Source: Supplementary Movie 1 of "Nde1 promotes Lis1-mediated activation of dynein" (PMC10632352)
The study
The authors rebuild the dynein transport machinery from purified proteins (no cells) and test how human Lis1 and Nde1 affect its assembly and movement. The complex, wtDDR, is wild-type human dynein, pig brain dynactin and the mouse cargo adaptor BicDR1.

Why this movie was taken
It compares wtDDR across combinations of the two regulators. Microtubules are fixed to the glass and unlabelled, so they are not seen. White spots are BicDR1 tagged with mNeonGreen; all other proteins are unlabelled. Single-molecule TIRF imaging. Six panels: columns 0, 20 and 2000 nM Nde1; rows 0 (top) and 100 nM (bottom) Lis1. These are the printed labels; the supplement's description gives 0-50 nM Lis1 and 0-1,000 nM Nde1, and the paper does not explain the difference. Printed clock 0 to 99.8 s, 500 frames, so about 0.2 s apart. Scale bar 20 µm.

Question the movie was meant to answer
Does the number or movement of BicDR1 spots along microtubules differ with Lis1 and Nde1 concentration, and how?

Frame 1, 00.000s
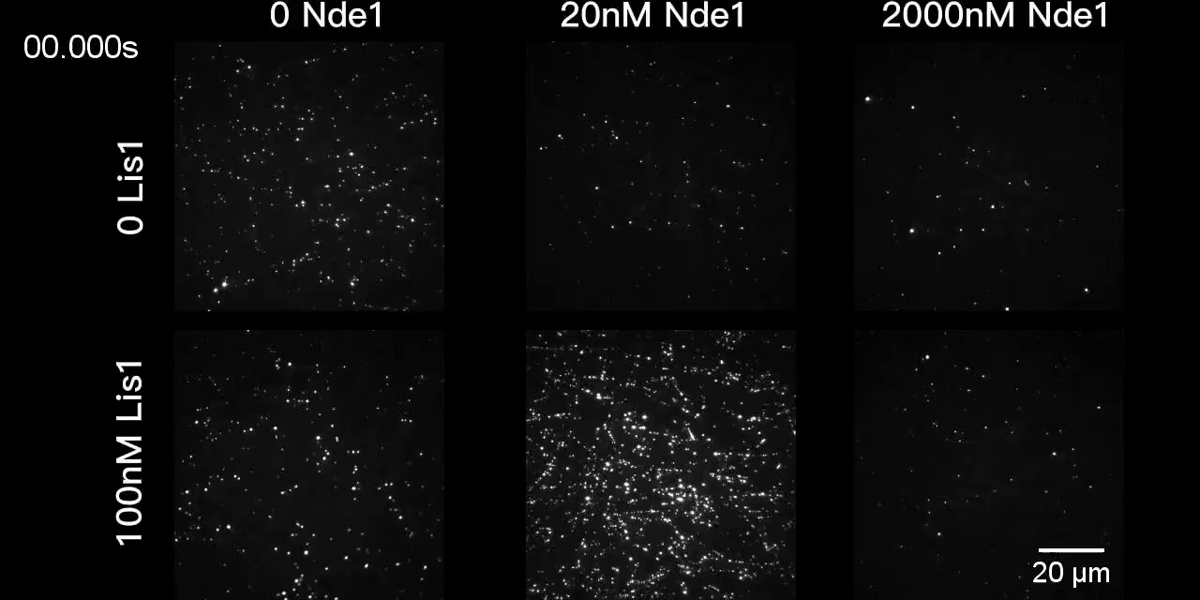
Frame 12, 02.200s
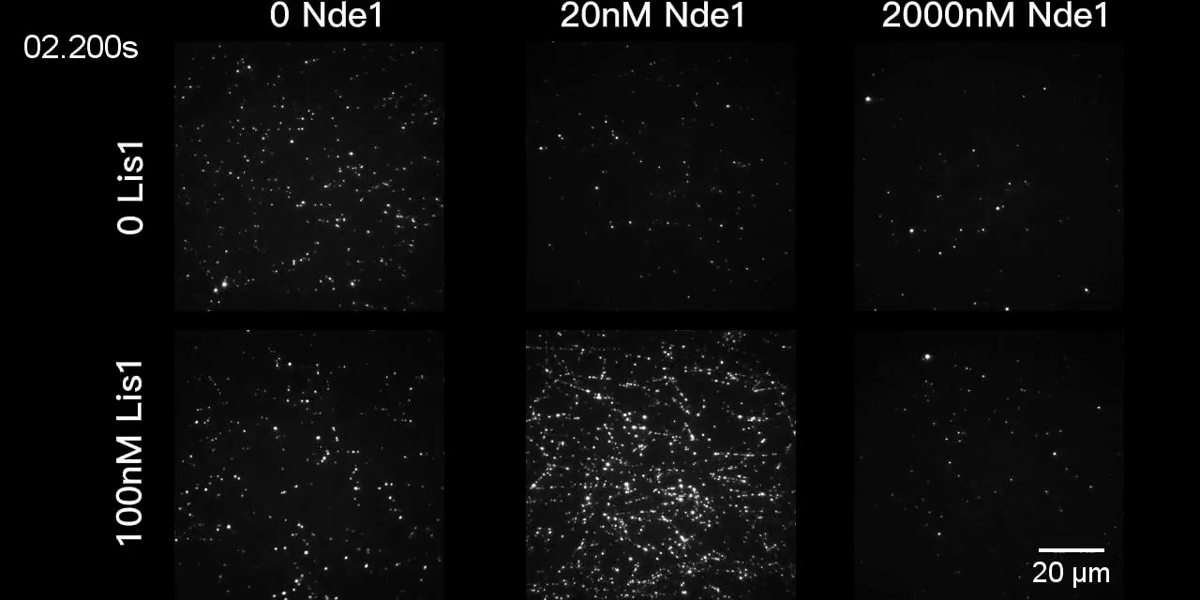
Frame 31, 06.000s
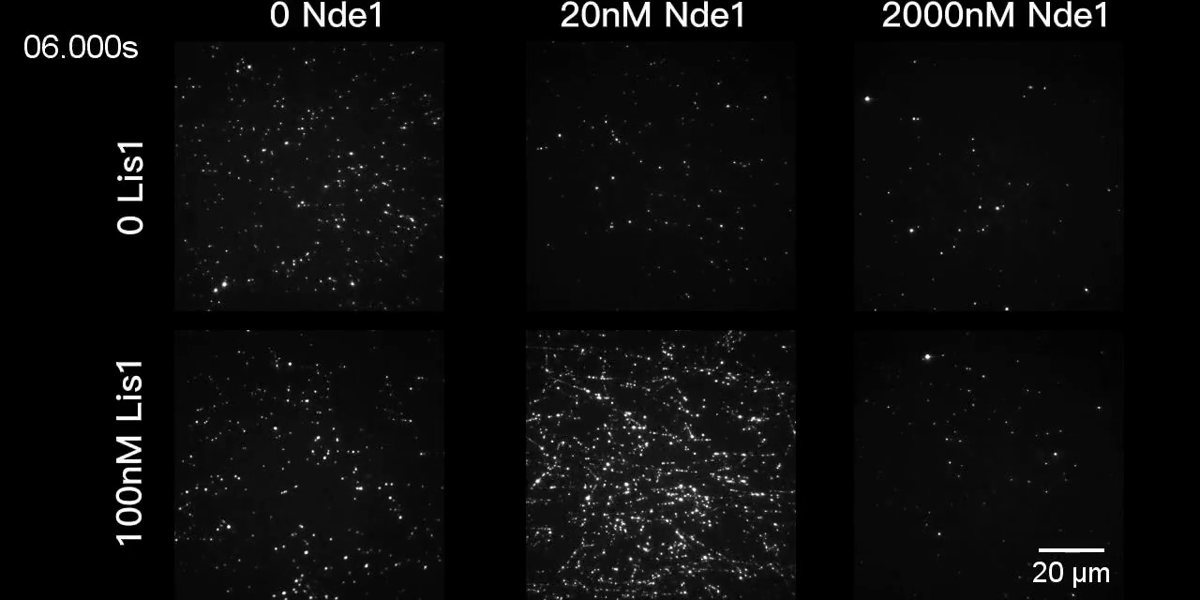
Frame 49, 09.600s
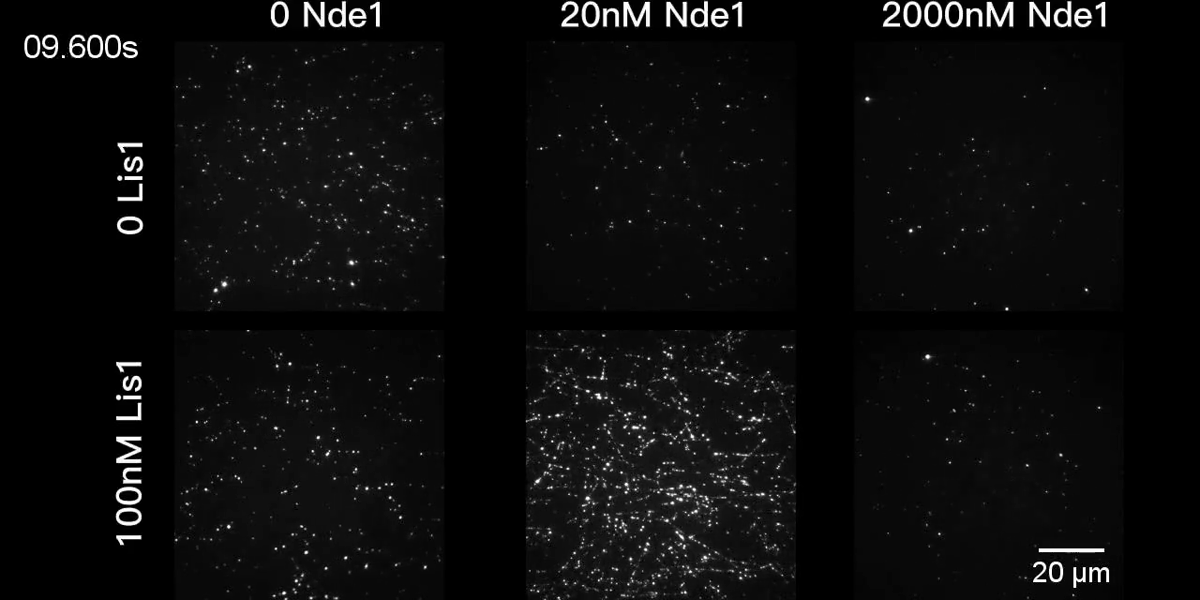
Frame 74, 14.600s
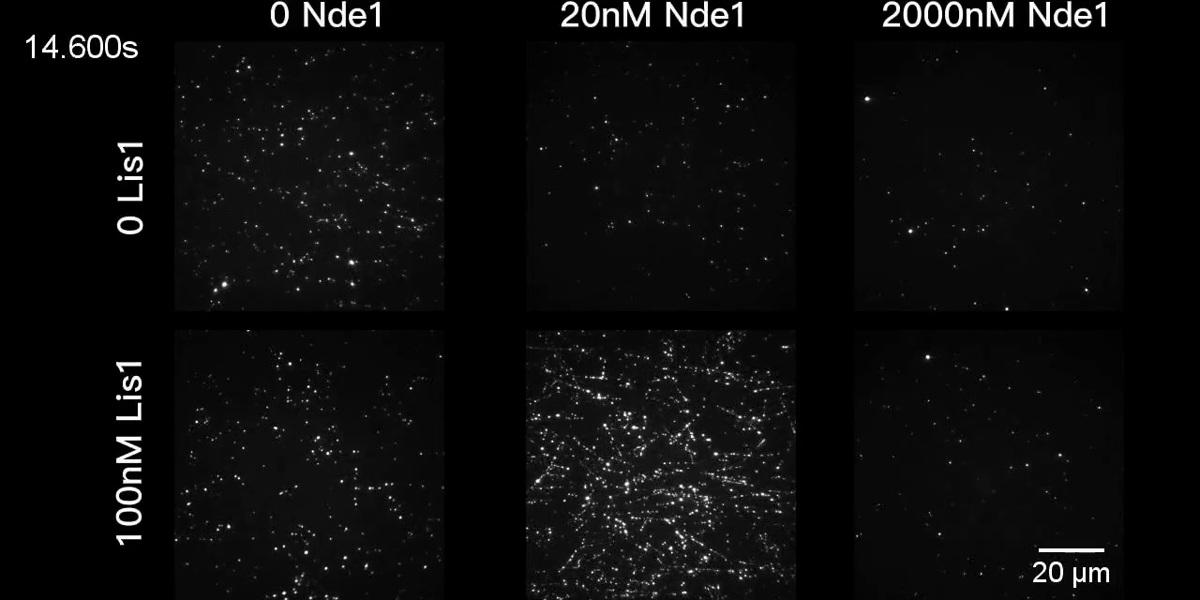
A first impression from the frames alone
Low-dose Nde1 without Lis1 appears to suppress BicDR1 binding and runs. Seen: without Lis1, 20 nM Nde1 gives about a third of the spots and a quarter of the runs found without Nde1 (17 against 72), from the first frame to the last. With Lis1 the same dose gives the largest gain. Established: Nde1 and dynactin p150 share a site on the dynein intermediate chain. Inference: one low dose may change sign depending on Lis1. Nde1 might hold dynein away from dynactin unless Lis1 opens dynein or is handed over. Inhibition at a dose usually thought of as helpful is not obvious from simple competition. The main alternative is that this single field had fewer microtubules.

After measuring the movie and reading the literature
Low-dose Nde1 drop likely reflects uneven fields
One field with a low dose of Nde1 and no Lis1 shows far fewer motor spots and runs than one untreated field, but the paper's per-microtubule counts show no change at that dose, so most of the gap probably comes from comparing two single, unmatched fields.

Dynein walks only after joining dynactin and an adaptor. Nde1 binds the dynein intermediate chain where dynactin also binds, so it could block assembly, yet it also brings in the activator Lis1. The first reader proposed that a low dose inhibits when Lis1 is absent.

First the limit: the test that would settle this, labelled microtubules in replicate fields, cannot be run here. The movie offers one field per condition, and neither of the two other motility movies has Nde1 without Lis1.

What is seen is real. Without Lis1, the 20 nM panel has 107 spots per frame against 295, and 25 runs against 131. The gap lasts throughout, survives five tracking thresholds and is not local defocus. Speed is unchanged.

The inhibitory reading is not supported. The paper measured 10 nM Nde1 without Lis1 per microtubule length and found equal means (Fig. 1c, n = 20 microtubules each, P = 0.95). The printed 20 nM may be the same dose, since the peer review file carries doses twice the published ones, but that is a guess.

Raw fields are poor measures in these movies. In Movie 1, all five other panels have fewer runs relative to the untreated field than plotted, by 1.7- to 5-fold. In Movie 2, all three have more than plotted, by 1.2- to 3.4-fold. Background and off-track landings are also about half in the 20 nM panel. A rich untreated field, or a different chamber or display, is the simplest account; this is inferred.

Some evidence goes the other way. I counted other runs on lines already marked by a run, which should not depend on microtubule density. The 20 nM rate was lower at all five thresholds, with ratios from 0.18 to 0.72, but on 2 to 11 revisits, and four of five intervals include no change. Fig. 1c shows more microtubules without any run at 10 nM (about 5 against 2), and microtubules were found from BicDR1 itself, so empty ones could be missed. A reduction of 2-fold or less is therefore possible.

Even then, the kind of effect is known. Ndel1 at 50 nM without Lis1 lowers landing of dynein-dynactin-BicD2 complexes 1.7-fold (PMC10248797), and the source paper discusses that study. Only its possible extension to 10-20 nM Nde1 with BicDR1 would be new, and this movie does not establish it.

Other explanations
1. Real but modest inhibition (about 2-fold or less) by competition for the dynein intermediate chain, as part of the gap: about 22%. For: matched revisit ratios of 0.5-0.7 at 4 of 5 thresholds; PMC10248797 finds a 1.7-fold lower landing rate with 50 nM Ndel1 without Lis1; the track-selection caveat. Against: Fig. 1c means equal; 4 of 5 intervals include no change.
2. Real 4- to 5-fold inhibition at 20 nM: about 6%. For: raw counts and the threshold-10 ratio of 0.18. Against: 4 of 5 thresholds give weaker ratios; Fig. 1c spread (s.d. about 0.6 and 0.85, n = 20) makes a fall to 0.25 unlikely.
3. Brightness or gain alone: about 5%. For: lower background. Against: run-spot brightness differs by 13%; 0/0 still has 79 runs at threshold 30 against 30 at threshold 4 in the 20 nM panel.
4. Bleaching: excluded; the gap is there from frame 1.

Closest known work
PMC10248797 (opened, passages; nearest): without Lis1, Ndel1 lowers processive landing of dynein-dynactin-BicD2 about 5-fold in its main assay (300 nM) and 1.7-fold at 50 nM; 50 nM phosphomimetic Ndel1 lowers it 10-fold, and Lis1 offsets this. Same: inhibition without Lis1 at moderate dose. Different: paralog, adaptor, dose; no strong activation with Lis1. PMC10632352 (opened; source): same complex at 10 nM, no effect. PMC10511499 (opened, passages): excess Ndel1 competes with p150 and precludes assembly, but leaves pre-assembled complexes intact. PMC9771362 and PMC9041303: seen in search only. Left as new: nothing established; only a possible effect of 10-20 nM Nde1 on BicDR1 complexes.

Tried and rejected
Revisit estimator: ratios 0.18-0.72 by threshold, too few revisits (2-11) to decide. In Movie 1 it gave 1.7x for Lis1 alone (plotted about 1.6x), 2.2x for Lis1 + 2000 nM (about 2.4x), but 6.5x for Lis1 + 20 nM (about 16x) and 0 for 2000 nM alone (about 0.54x); in Movie 4, WT v -Nde1 gave 2.1x where the paper plots about 6x. It compresses large gains and is weak at low counts. Crossing thresholds for panel brightness gave 0.70, 0.65 and 0.20. Microtubule length from projections: not separable from the runs. Preprint not available.

